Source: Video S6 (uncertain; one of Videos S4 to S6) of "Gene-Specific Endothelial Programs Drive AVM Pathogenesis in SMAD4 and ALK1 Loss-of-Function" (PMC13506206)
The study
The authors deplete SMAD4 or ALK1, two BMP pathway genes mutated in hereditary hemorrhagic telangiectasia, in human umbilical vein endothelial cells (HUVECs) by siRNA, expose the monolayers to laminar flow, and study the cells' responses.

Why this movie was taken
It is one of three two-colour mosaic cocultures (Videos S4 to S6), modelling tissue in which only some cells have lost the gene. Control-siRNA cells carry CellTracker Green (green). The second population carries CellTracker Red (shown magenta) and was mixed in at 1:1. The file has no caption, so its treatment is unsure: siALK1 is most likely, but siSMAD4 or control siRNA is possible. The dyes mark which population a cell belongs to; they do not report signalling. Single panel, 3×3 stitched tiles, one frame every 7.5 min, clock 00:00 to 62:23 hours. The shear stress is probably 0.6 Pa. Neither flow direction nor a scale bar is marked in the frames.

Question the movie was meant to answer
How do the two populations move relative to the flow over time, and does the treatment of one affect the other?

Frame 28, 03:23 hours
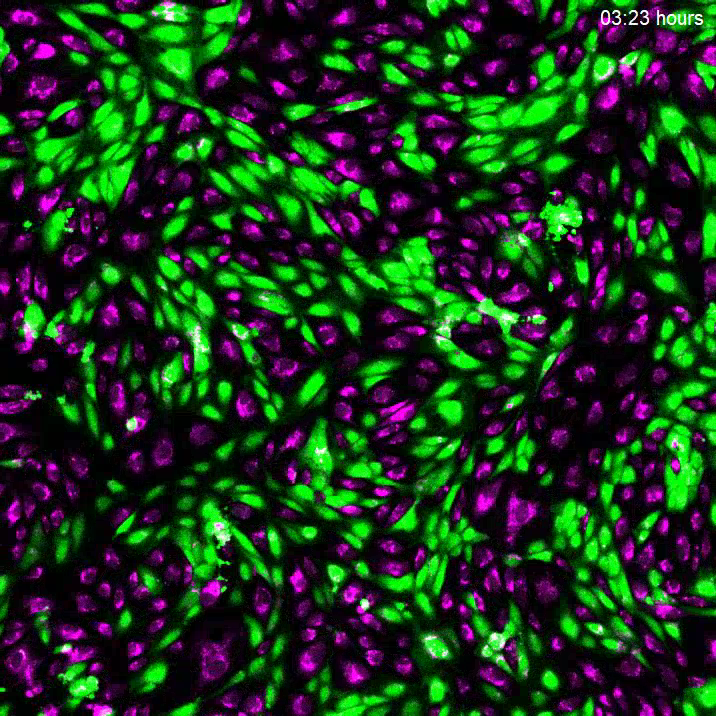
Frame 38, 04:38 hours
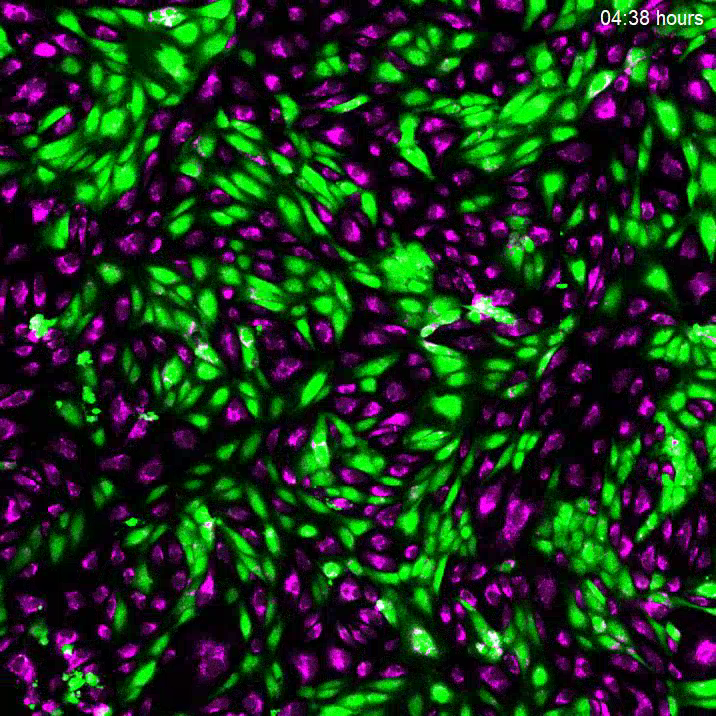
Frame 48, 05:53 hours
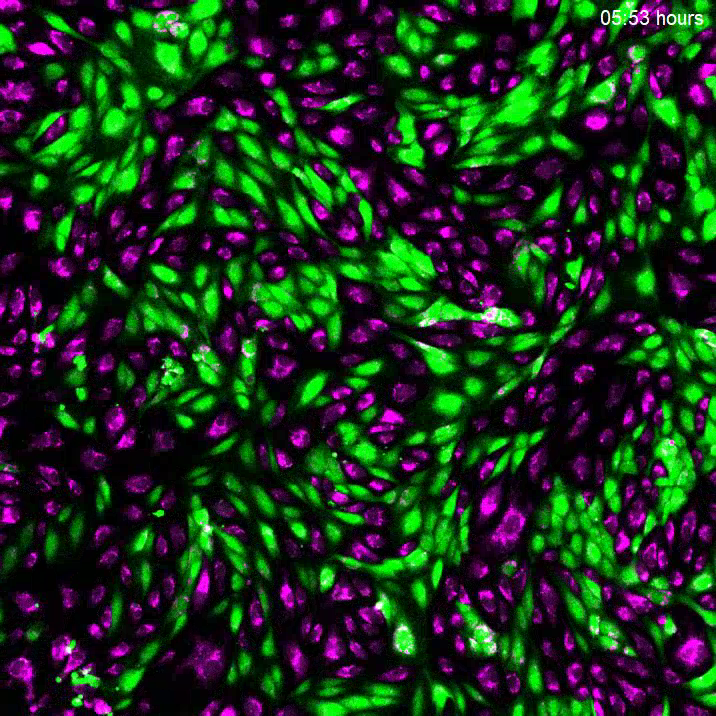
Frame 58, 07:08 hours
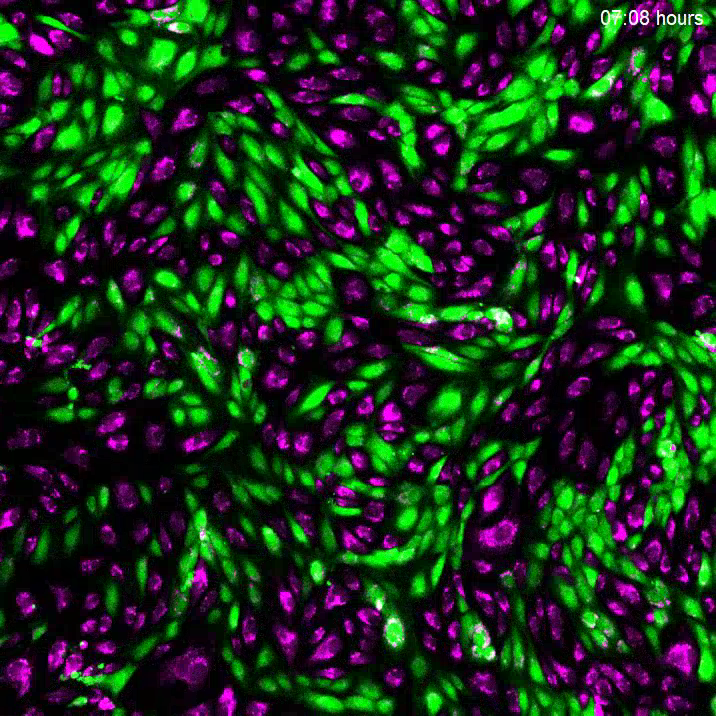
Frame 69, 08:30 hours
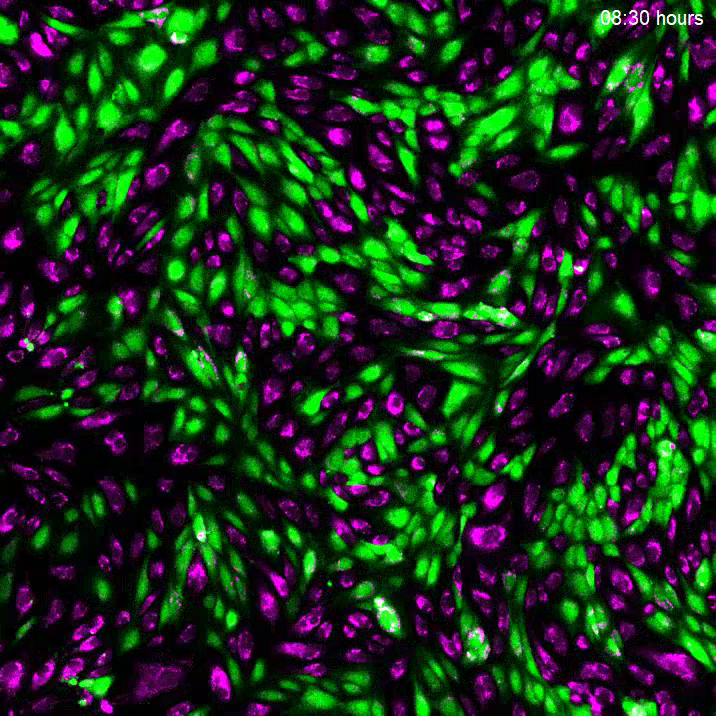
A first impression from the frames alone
CellTracker Red cells acquire the leftward bias before control cells, then control cells catch up. Seen, from the tracking in the notes: between about 03:30 and 07:00 CellTracker Red cells advance left roughly twice as fast on average as nearby control cells. By 08:30 about two-thirds of both populations move left. A delay that closes suggests a difference in how quickly direction is sensed or acted on, not in final migratory capacity. The summary says the sister mosaics show no consistent early lead of this size. Inference: knockdown may lower the threshold for reading flow, and control cells may then be recruited through junctions. Dye load, unequal adhesion or initial cell position could give the same result, and the siRNA in this file is unknown.

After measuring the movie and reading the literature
Red-labelled cells outrun control neighbours under flow
In one mixed sheet of vessel-lining cells under flow, the red-labelled cells (probably lacking SMAD4) begin like the normal cells beside them, speed up upstream after two to three hours, and stay faster on average for most of the film, apart from a brief near-tie between neighbours at about eight hours.

Endothelial sheets under gentle flow slowly organise and crawl upstream. In this mosaic both colours end up moving left, about 95% of red and 88% of green steps at 32-44 h, so left is taken as upstream (inferred). The first reader said red cells get the bias first and controls then catch up. Two decisive tests, a dye swap and a replicate of this mosaic, cannot be run here.

The early lead is real in this one field. At 3.5-7 h red advances 3.5 px/h and green 1.9, in 14 of 16 blocks; neighbour pairs give 3.3 against 1.5, also 14 of 16; optical flow gives 3.7 against 1.9 in 10 of 10 frame pairs. A synthetic shift is recovered equally in both colours, and track length and density do not explain it.

The timing needs correcting. For two hours the two move alike; then red accelerates. Among neighbours the gap nearly closes at 7.5-9.5 h (0.43 px/h, CI -0.15 to 0.92), which is probably what the reader saw, but it reopens to 1.0-1.5 px/h and is still 0.8 at 50-56 h. Field averages never close.

The sister mosaics temper this. They make short gaps of either sign, some with intervals excluding zero, and s015 has a smaller lead in the same window. None lasts or reaches this size: the main gap beats their early maximum in 17 of 21 hours. Both sisters show a late red lead about a third to a half as large, so dye or tracking may contribute late.

The red cells are probably siSMAD4, not siALK1. File order makes this Video S5, and s013 and s015 turn upstream when the paper's control-control and siALK1 mosaics do. The inferred siSMAD4 monoculture runs upstream early; the control one does so later and then reverses. The lead then fits the paper's stronger flow response of SMAD4-depleted cells and earlier set-point work. A lower threshold is untested.

Recruitment of controls is seen only between dishes, one movie each. Within this dish green speed did not detectably follow the share of red neighbours, and red did not lead green locally; wide intervals leave contact recruitment open, and junctions were not tested.

The paper already reports the mutant drive and the effect on controls. What is left is a same-dish time course, possibly plotted in Figure S4, which I could not open.

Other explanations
1. Dye or dye-specific tracking as the main cause (about 8%). Against: no 3.5-7 h lead in s013; synthetic shift and optical flow. For: red also leads in both sisters after 24 h (mean +0.38 and +0.55 against 1.12 px/h in the main movie), so up to about half of the LATE gap may be of this kind.
2. Starting position, density or swirls in one field (about 9%). Against: 14/16 blocks, neighbour pairs and all density terciles agree. For: one field; sister mosaics make short gaps of either sign, up to 1.07 px/h for an hour.
3. Red is siALK1 or siCTRL after all (about 8%): no caption. s015 has a weaker early red lead, so an siALK1 effect of this sign is not excluded. Against: file order and timing of the upstream turn.
Not exclusive of the best explanation: general motility. Total speed is also higher in red (7.2-8.2 vs 5.7-6.9 px/h in hours 3-8), together with a higher left-going share (0.70 vs 0.62 at 3 h), so both speed and direction contribute.

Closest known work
Nearest: PMC13506206 (source, opened). Same: siSMAD4 cells are driven upstream more strongly, and mixed-in controls follow. Left over: the common start, the split at 2-3 h, the near-tie between neighbours at about 8 h and the reopened gap, none of which is in the text read (Figure S4 unseen).
PMC11741317 (its preprint, passages opened): controls end up 'following the migration pattern of siSMAD4 cells'; no early red-green timing in those passages.
PMC10503796 (passages opened): SMAD4 loss lowers the shear set point and increases alignment and polarity against flow in HUVECs; not a mosaic migration study in the passages read.
PMC13626832 (abstract only): lower set point in Smad4-deficient cells, via c-KIT.

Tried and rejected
Drift as cause of the gap (cannot act on one colour); track survival and density; channel bias; red-leads-green lag and local recruitment in the main movie (none detected). The recruitment test is able to find a slope, since it does in s015 at 10-16 h and 20-30 h. My own first wording, that green never closes the gap, was too strong: neighbour pairs nearly close it at 7.5-9.5 h. Common leftward motion at 0-2 h could not be separated from drift. No repeated frames in frames 1-119 and no drift step above 0.7 px in frames 1-109. The first tracking run did not finish and was redone in pieces.

